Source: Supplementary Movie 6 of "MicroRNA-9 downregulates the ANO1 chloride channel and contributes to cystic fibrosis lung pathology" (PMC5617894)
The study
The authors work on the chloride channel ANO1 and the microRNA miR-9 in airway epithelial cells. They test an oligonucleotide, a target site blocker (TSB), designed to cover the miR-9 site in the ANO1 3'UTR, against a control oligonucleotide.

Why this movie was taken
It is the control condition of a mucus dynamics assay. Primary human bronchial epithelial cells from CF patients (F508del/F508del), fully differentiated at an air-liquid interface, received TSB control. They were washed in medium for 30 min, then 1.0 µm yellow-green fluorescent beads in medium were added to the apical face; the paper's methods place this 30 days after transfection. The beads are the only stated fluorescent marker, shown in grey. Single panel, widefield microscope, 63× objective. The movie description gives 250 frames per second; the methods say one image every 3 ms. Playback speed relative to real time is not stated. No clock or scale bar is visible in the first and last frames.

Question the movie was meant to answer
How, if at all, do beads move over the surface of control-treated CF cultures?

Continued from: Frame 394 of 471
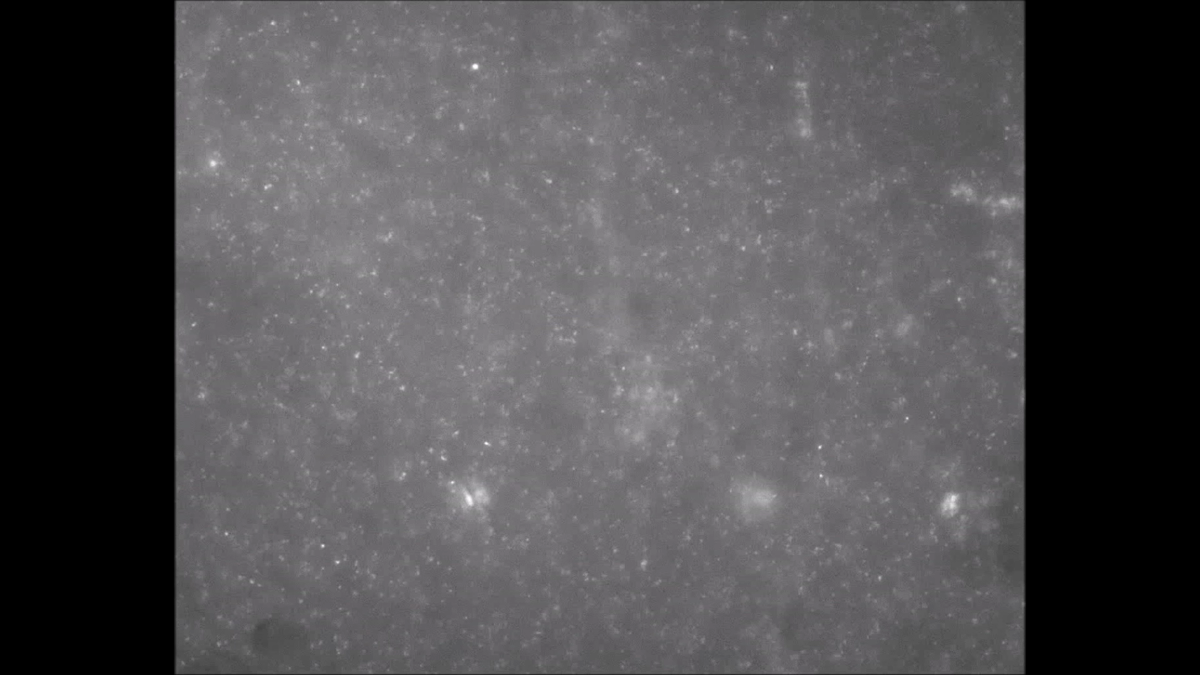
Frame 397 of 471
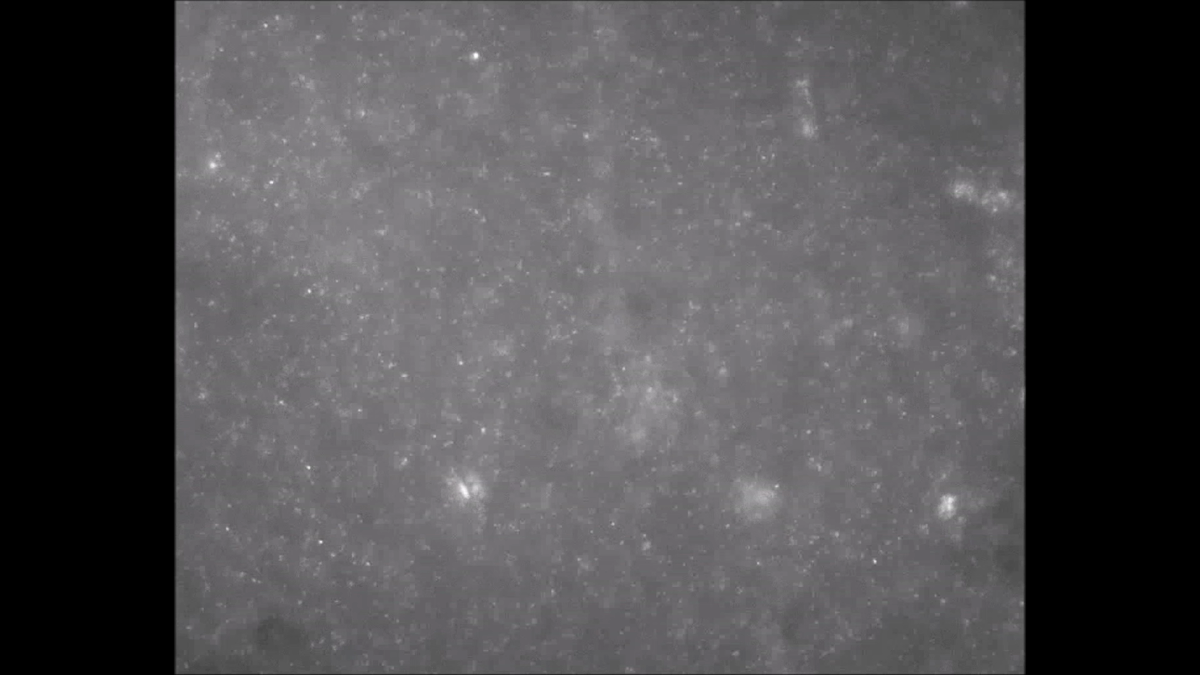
The control CF surface takes one more ordinary step of its stream past held material. The large aggregate shifts by just over 1% of the field, downstream and toward the far side, and keeps its lobed form, so its beads are probably bound together. Loose beads around it move by almost the same amount in a similar direction, so load size makes no clear difference here.

A bead between the halted clump and its bright neighbour goes about 2%, but the loose beads there have been taking longer steps all along. The contrast is therefore between a faster and a slower lane, as uneven ciliary drive or different depths would give, and not between light and heavy cargo. The central haze, both clumps and the beaded row keep their places, so this is not a stage shift. The image softens slightly, which may account for the strand's blunter look and the loss of some faint beads.

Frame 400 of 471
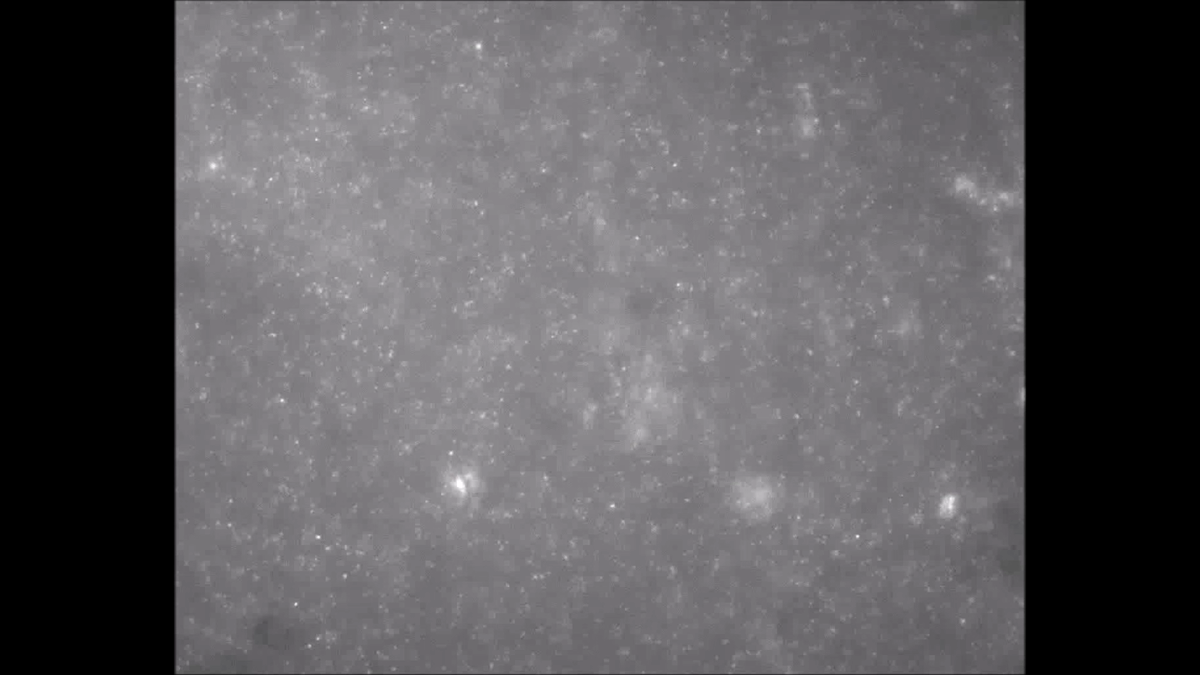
The CF surface moves its loose beads and its large load in the same stream, each lane at its own pace. The aggregate shifts by nearly 1% of the field, downstream and slightly toward the far side, and the beads close around it by about the same. Its lobes merge slightly, as a small tumble or refocus would do. Beads between the halted clump and its bright neighbour go about 2%, as in earlier images, so their longer step belongs to that lane and is no sign of drag on the aggregate. The bead near the far-side edge barely moves, as before.

The clumps, central haze and beaded row hold, so anchoring persists. The strand's outer part again reaches as far as before, so brief flexing or focus explains its changed look. The field brightens sharply, which changes which faint beads can be seen, but the stream's directions and step sizes carry on across the change.

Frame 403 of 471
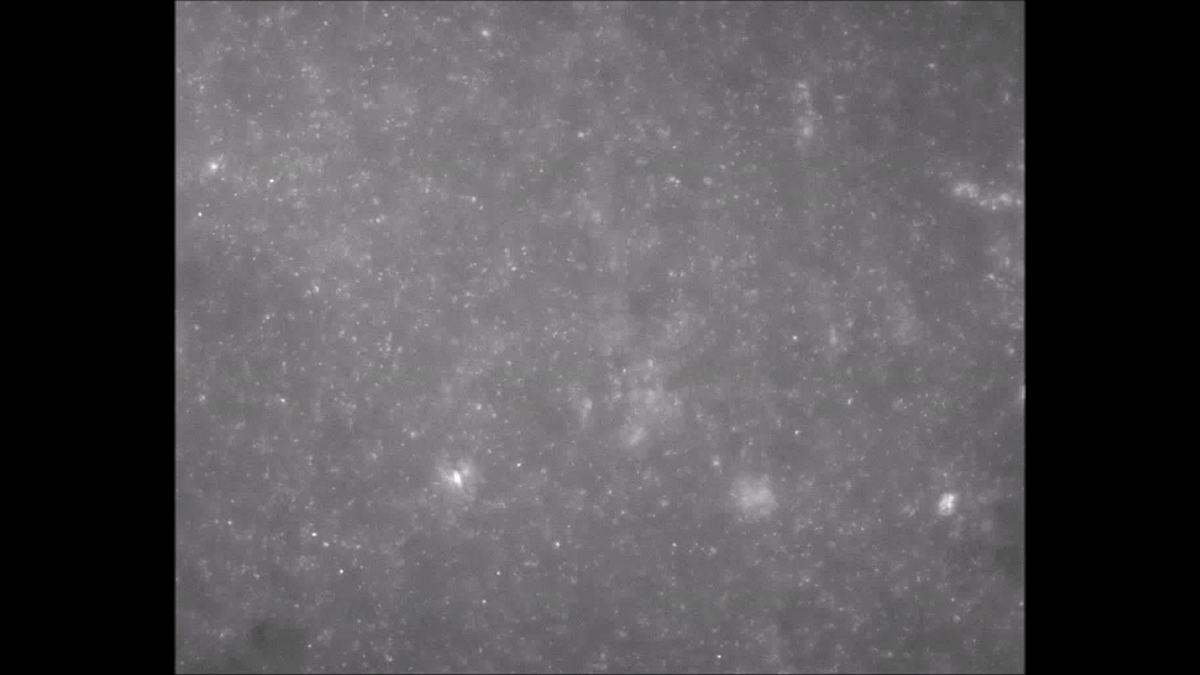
The control CF surface drifts on past its held mucus, with the large aggregate keeping pace with the beads beside it. The aggregate moves just under 1% of the field, downstream and a little toward the far side, and the loose beads around it move by almost exactly the same amount in the same direction. A small bead and a large load are therefore carried alike here, as objects in one fluid layer would be, or as beads linked to the aggregate by unlabelled mucus.

Loose beads elsewhere continue in their usual lanes: obliquely inward on the strand's side, straight downstream in the middle and slowly inward near the far-side edge. Several mid-field steps are somewhat shorter than before, but a single step is too little to call a slowdown. The clumps, central haze and beaded row hold. The image changes again in brightness, so the loss of individual faint beads says nothing about clearance.

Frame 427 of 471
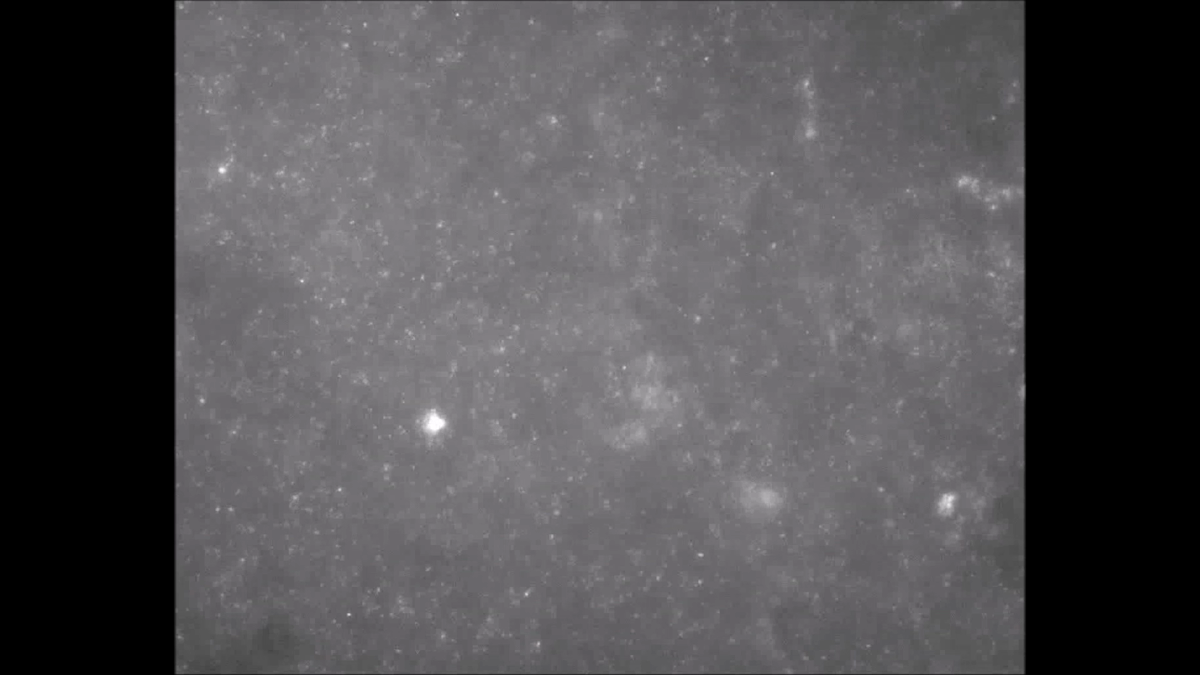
The CF surface keeps carrying its large aggregate, which travels about 7% of the field downstream, leaning slightly toward the far side. It moves in even steps of under 1%, without pulses or stops. Beads around it take similar or slightly smaller steps, and the mid-field stream as a whole is about a quarter slower than earlier. Load and beads easing together points to a modestly weaker drive, as a change in ciliary beating or in the depth being sampled could give, and not to mucus catching this load. The lobed, haloed form gathers into a compact, brighter body. A bead cluster held together by mucus or debris would look like this as it tumbled or came into focus, so I would not call it tightening.

The bead near the far-side edge creeps inward by only about 1%, so the drive still differs across the surface, as with patchy cilia or layered flow. The bright neighbour, strand and beaded row hold. The central haze loses its small outlying patch and its lower part spreads sideways, from soft mucus being reshaped or from a focus change.

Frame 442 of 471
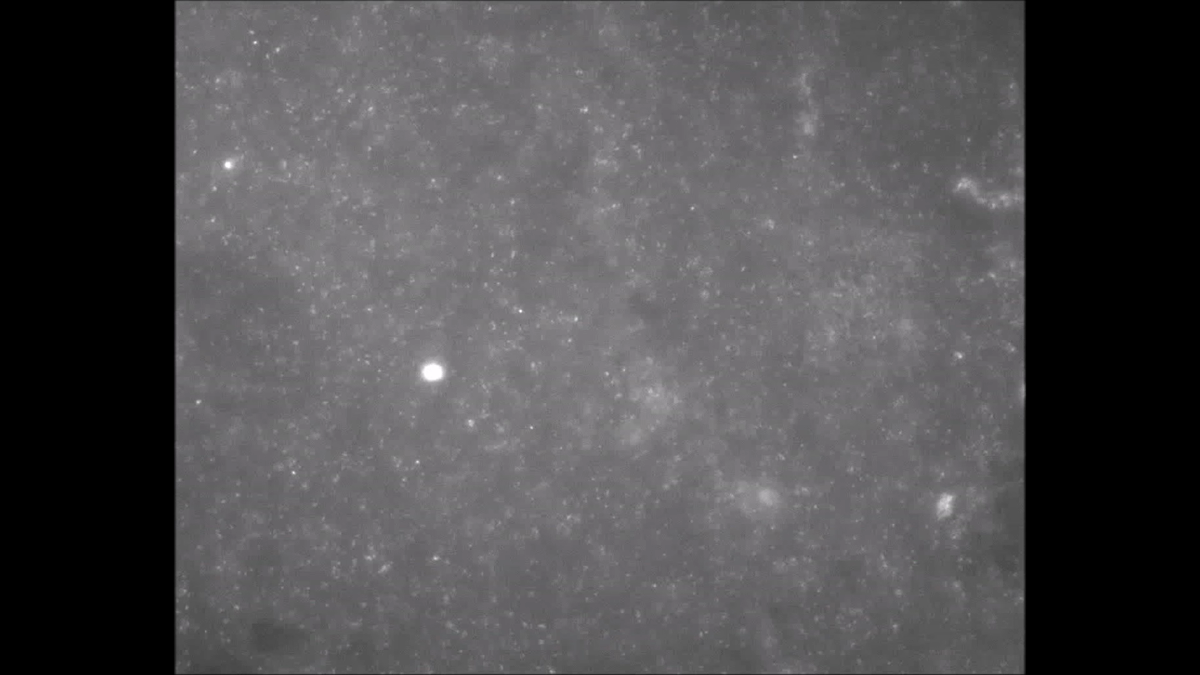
The CF surface moves its large aggregate faster, and the load now outruns the beads beside it. The aggregate travels about 6% of the field almost straight downstream. It never rests, and its steps grow from about 0.8% to nearly 2% of the field. Loose beads close by keep their short steps, and even the fastest mid-field lane recovers only to just over 1%. A surface-wide surge would have sped them up as well, so the aggregate has probably moved into a faster layer, perhaps farther from the cells. Its lobes disappear and it becomes a smooth, round, very bright body, consistent with the tumble or change of depth that such a move would bring. Mucus is clearly not holding it.

The bead near the far-side edge creeps inward by about 1%, roughly across the aggregate's path, so drive remains uneven. The two clumps and the beaded row hold. The central haze looks fainter, its lower part most, and the strand smoother; loss of image detail is the simplest cause.

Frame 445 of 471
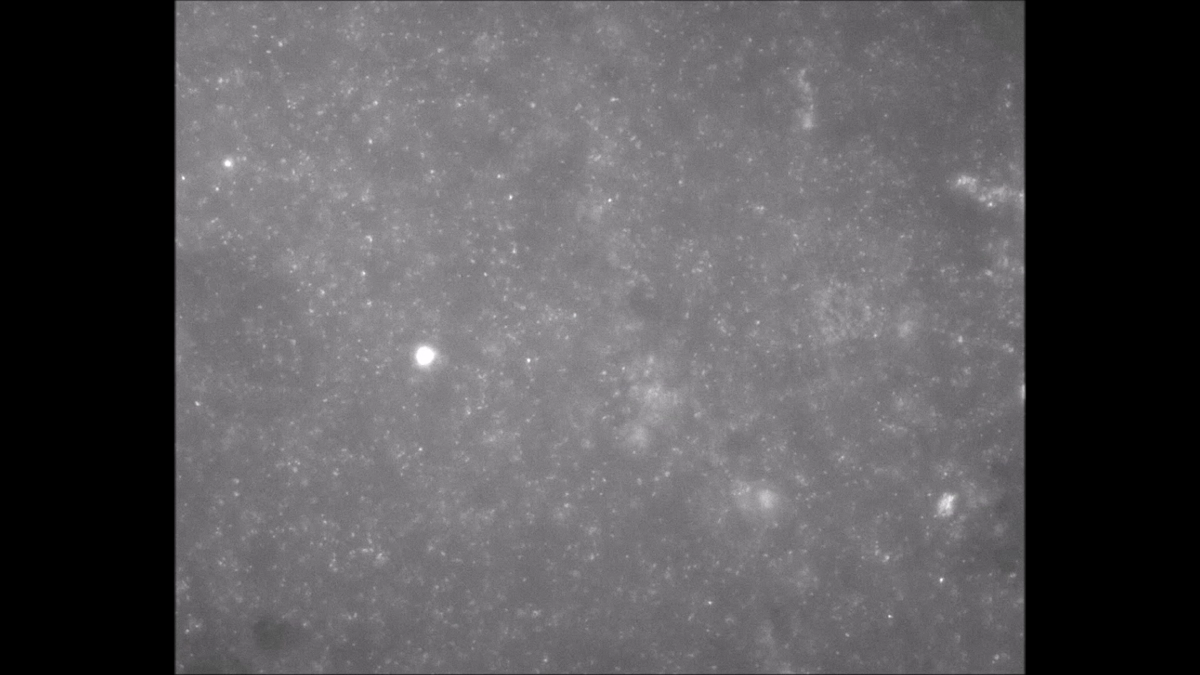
The CF surface carries its large aggregate onward at its fastest pace so far. The aggregate moves about 2% of the field in one new image, still downstream but now leaning more toward the far side, a slightly longer step than the last. Loose beads in the same lane move only about half as far or less, so the aggregate still outruns the layer in which most beads lie. A probable single-bead match just behind it keeps closer pace, perhaps because it rides in the same faster layer. The bead near the far-side edge barely moves, and the clumps, strand and beaded row hold, so this is not a stage shift.

The central haze's lower part is plain again in its old place and the strand looks beaded, so this material had stayed where it was. The field brightens and sharpens here, but bead displacements do not jump with it.

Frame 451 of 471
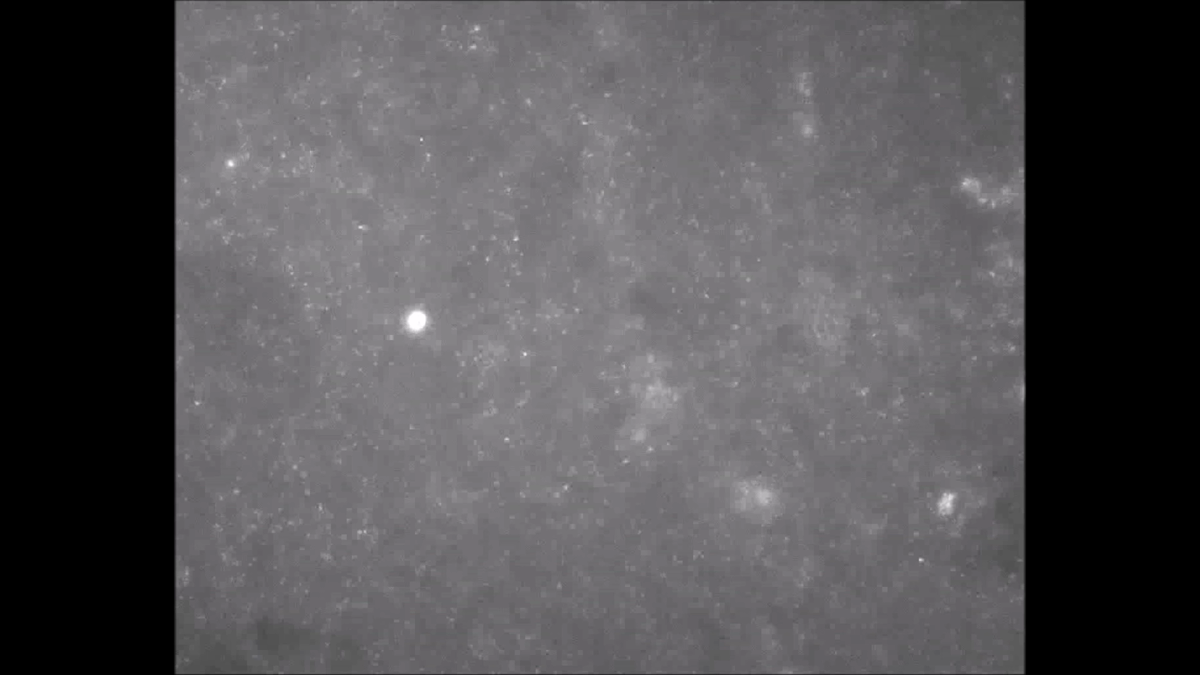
The CF surface carries its large aggregate at a steady, fast pace, free of the mucus held around it. The aggregate travels about 4% of the field in two steps of just over 2%, downstream and slightly toward the far side. That is more than twice its step at frame 427, and well beyond the loose beads nearby, which still move about 0.5 to 1%. The speeding up has levelled off without reversing, as expected once the load has settled in a faster layer.

Below the bright neighbour, on its upstream side, a bright single bead also keeps moving, covering about 3% downstream and toward the far side in two similar steps while the clump stays fixed. Fluid therefore still slips past anchored material. A bead between the aggregate and the central haze moves under 1%, in a lane where loose beads have been slow throughout, and the one near the far-side edge barely creeps inward. Such lasting differences between neighbouring lanes fit uneven ciliary drive or different depths; residual flow remains possible. Many faint beads disappear as image detail softens, so their loss says nothing about clearance.

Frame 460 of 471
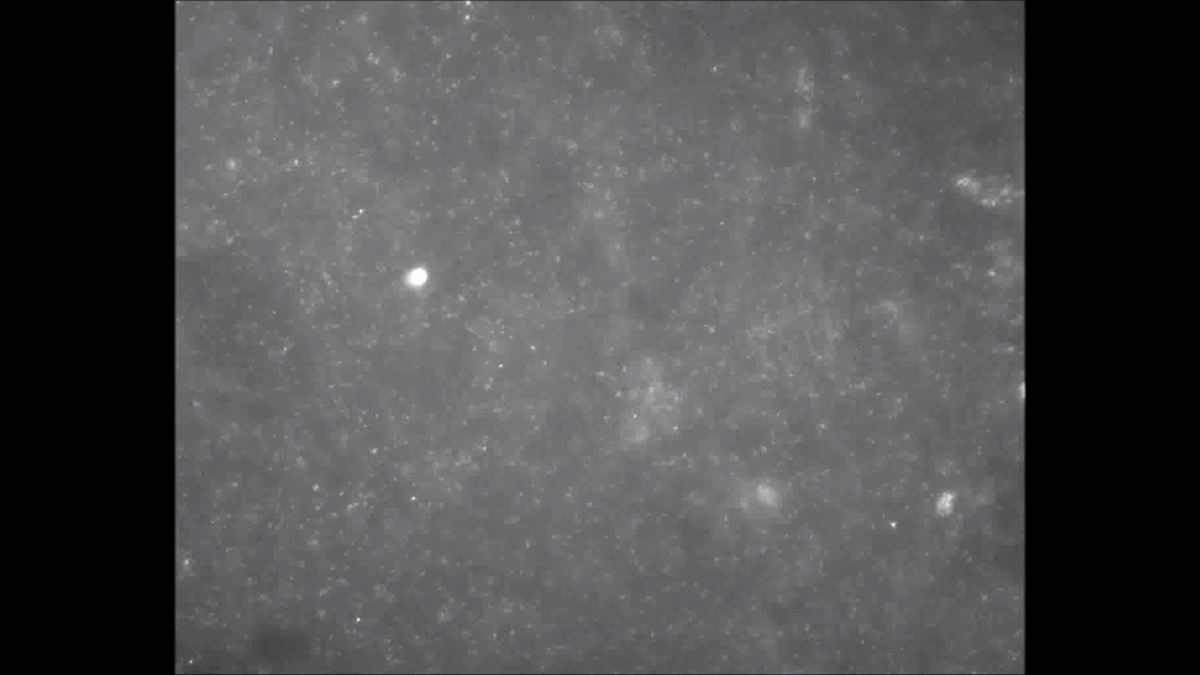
The CF surface keeps carrying its large aggregate, which now eases back to the pace of the beads in its lane. It travels about 5% of the field almost straight downstream, in steps that shorten from 2% to about 1.3%. In the last step, two probable single-bead matches trailing it move about the same distance in the same direction, and so does the fast mid-field bead lane. At that moment a small bead and a large load ride one current, so the aggregate has probably dropped out of the faster layer.

The bead by the bright neighbour covers a similar distance, slanting toward the far side, without a comparable slowing, and mid-field beads hold their step. The aggregate's slowing is therefore local and not a weakening of flow over the whole field; growing drag from mucus is possible, but nothing visible holds it.

The bead between the aggregate and the central haze goes only about 1%, drifting toward the strand's side, so drive still differs over short distances or depths. The clumps and strand hold. The far-side bead holds too; its dimming is probably focus.

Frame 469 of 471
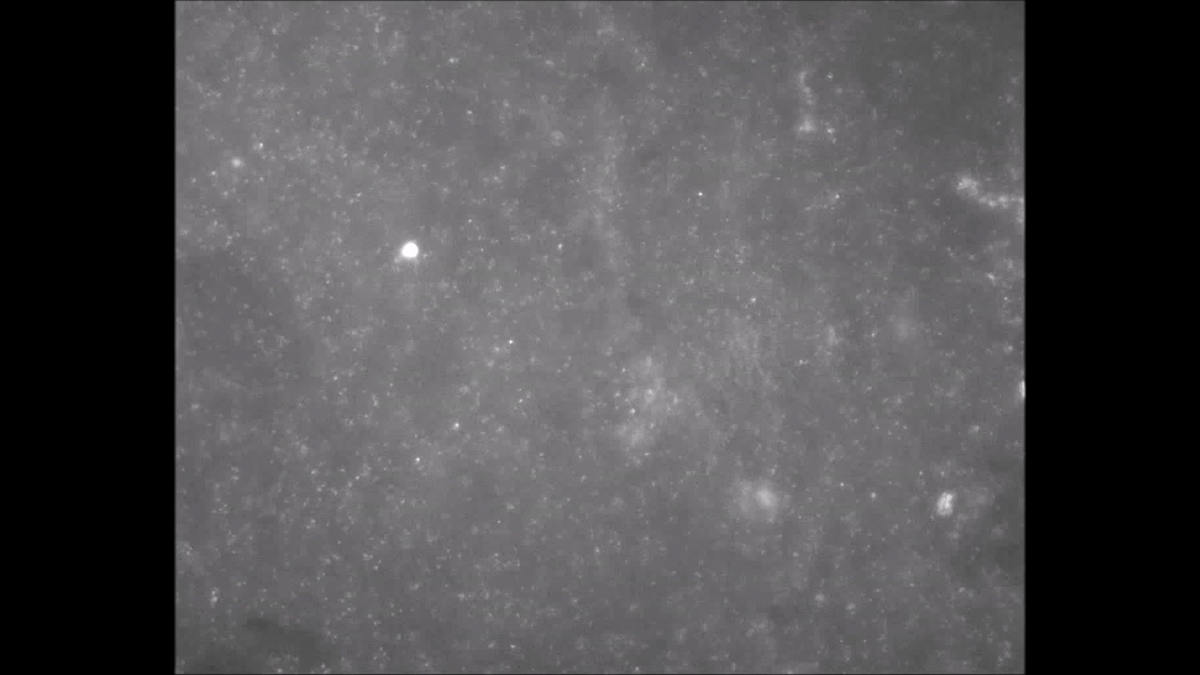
The control CF surface keeps carrying its large aggregate, now at about the pace of its lane. The aggregate covers about 3% of the field in three nearly equal steps of about 1%, downstream with a slight lean toward the far side. Fast mid-field beads step about the same or slightly more, a probable bead match trailing it covers about 4 to 5%, and the bead by the bright neighbour about 4%, dimming as it goes. Small differences like these fit separate lanes or depths, and slight drag on the larger load is possible.

A probable bead between the aggregate and the central haze moves about 3%, leaning toward the strand's side, so paths still diverge locally. The far-side bead creeps inward by less than 1%. The clumps, strand and central haze stay held; the beaded row's clearer thread form may be focus. Near the end of this recording, the baseline is a lasting downstream stream of loose beads, uneven in speed, running past tethered material that hardly shifts. Cilia are the probable drive, with residual flow still possible.

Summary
In airway epithelium, secreted chloride draws water onto the surface, and cilia beating in that liquid carry mucus along. F508del/F508del cells secrete chloride poorly, and the control oligonucleotide should leave miR-9 repression of ANO1 in place. Only bead motion is visible here; ion transport, cilia and mucus must be inferred.

From the first frames to the last, loose beads run in one organised stream, from the edge where the clump started toward the opposite edge. Mid-field steps are about 1% of the field's width per new image, longer and oblique toward the strand's side, and very short near the far-side edge. The pattern hardly changes, apart from a slowing of about a quarter in mid-field around frames 403 to 427. Larger loads enter this stream. By frame 61 a clump had travelled about a tenth of the field, then it stalled. A blurred patch entered behind the strand about frame 64, passed a knot that was already there, and turned back across the beads by 211. A bright aggregate left over the downstream edge just after 274, and another entered about 352 and crossed half the field by 469. The hazy clump, bright neighbour, knot and strand stayed anchored, with only slow creep. The file shows a new image about every third frame, so times are frame numbers.

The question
Yes, beads move. Over this control CF surface they travel persistently and in a shared general direction, but at very unequal speeds. Wherever loose-bead motion could be resolved, almost none ran against the stream; much of the strand's side could not be resolved. The surface is neither frozen nor moving as one sheet: lanes differ several-fold and some material stays tethered. Without a scale or confirmed image timing I cannot give a speed. If the images are consecutive at the stated rate, the record lasts about 0.6 s, too short for steadiness to exclude residual flow. In the companion movie of the ANO1 blocker, beads take roughly twice the step per image, but one field each, with no confirmed timing, cannot show that transport is impaired here or tie it to ANO1.

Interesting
First, the stream keeps its lanes throughout, with fast and nearly still beads close together. In washed human bronchial cultures, cilia drive bead tracks, and beads stay immobile where ciliated cells are lacking (PMC5799192). Patchy cilia would explain the lanes here. I am confident of the pattern, less of the cause. Imaging cilia and beads together, before and after arresting cilia, would separate ciliary drive from residual flow.

Second, the aggregate matched nearby beads until about 427, then reached roughly twice the pace of the fastest mid-field beads by 451 and fell back to their pace by 460. It may have visited a faster layer farther from the cells. The speed change is clear, the depth is a guess. Fast volumetric tracking would test it.

Third, the early clump stalled while beads streamed past, and the knot gained a beaded row on its downstream side after about 343. Tethered mucus may capture loads and be drawn into threads; in CF pigs, elastic mucus strands hold material back until disulfide bonds are broken (PMC9060506). Confidence is moderate, because focus changed and nothing labels mucus. Mucin staining, then a reducing agent, would test it.

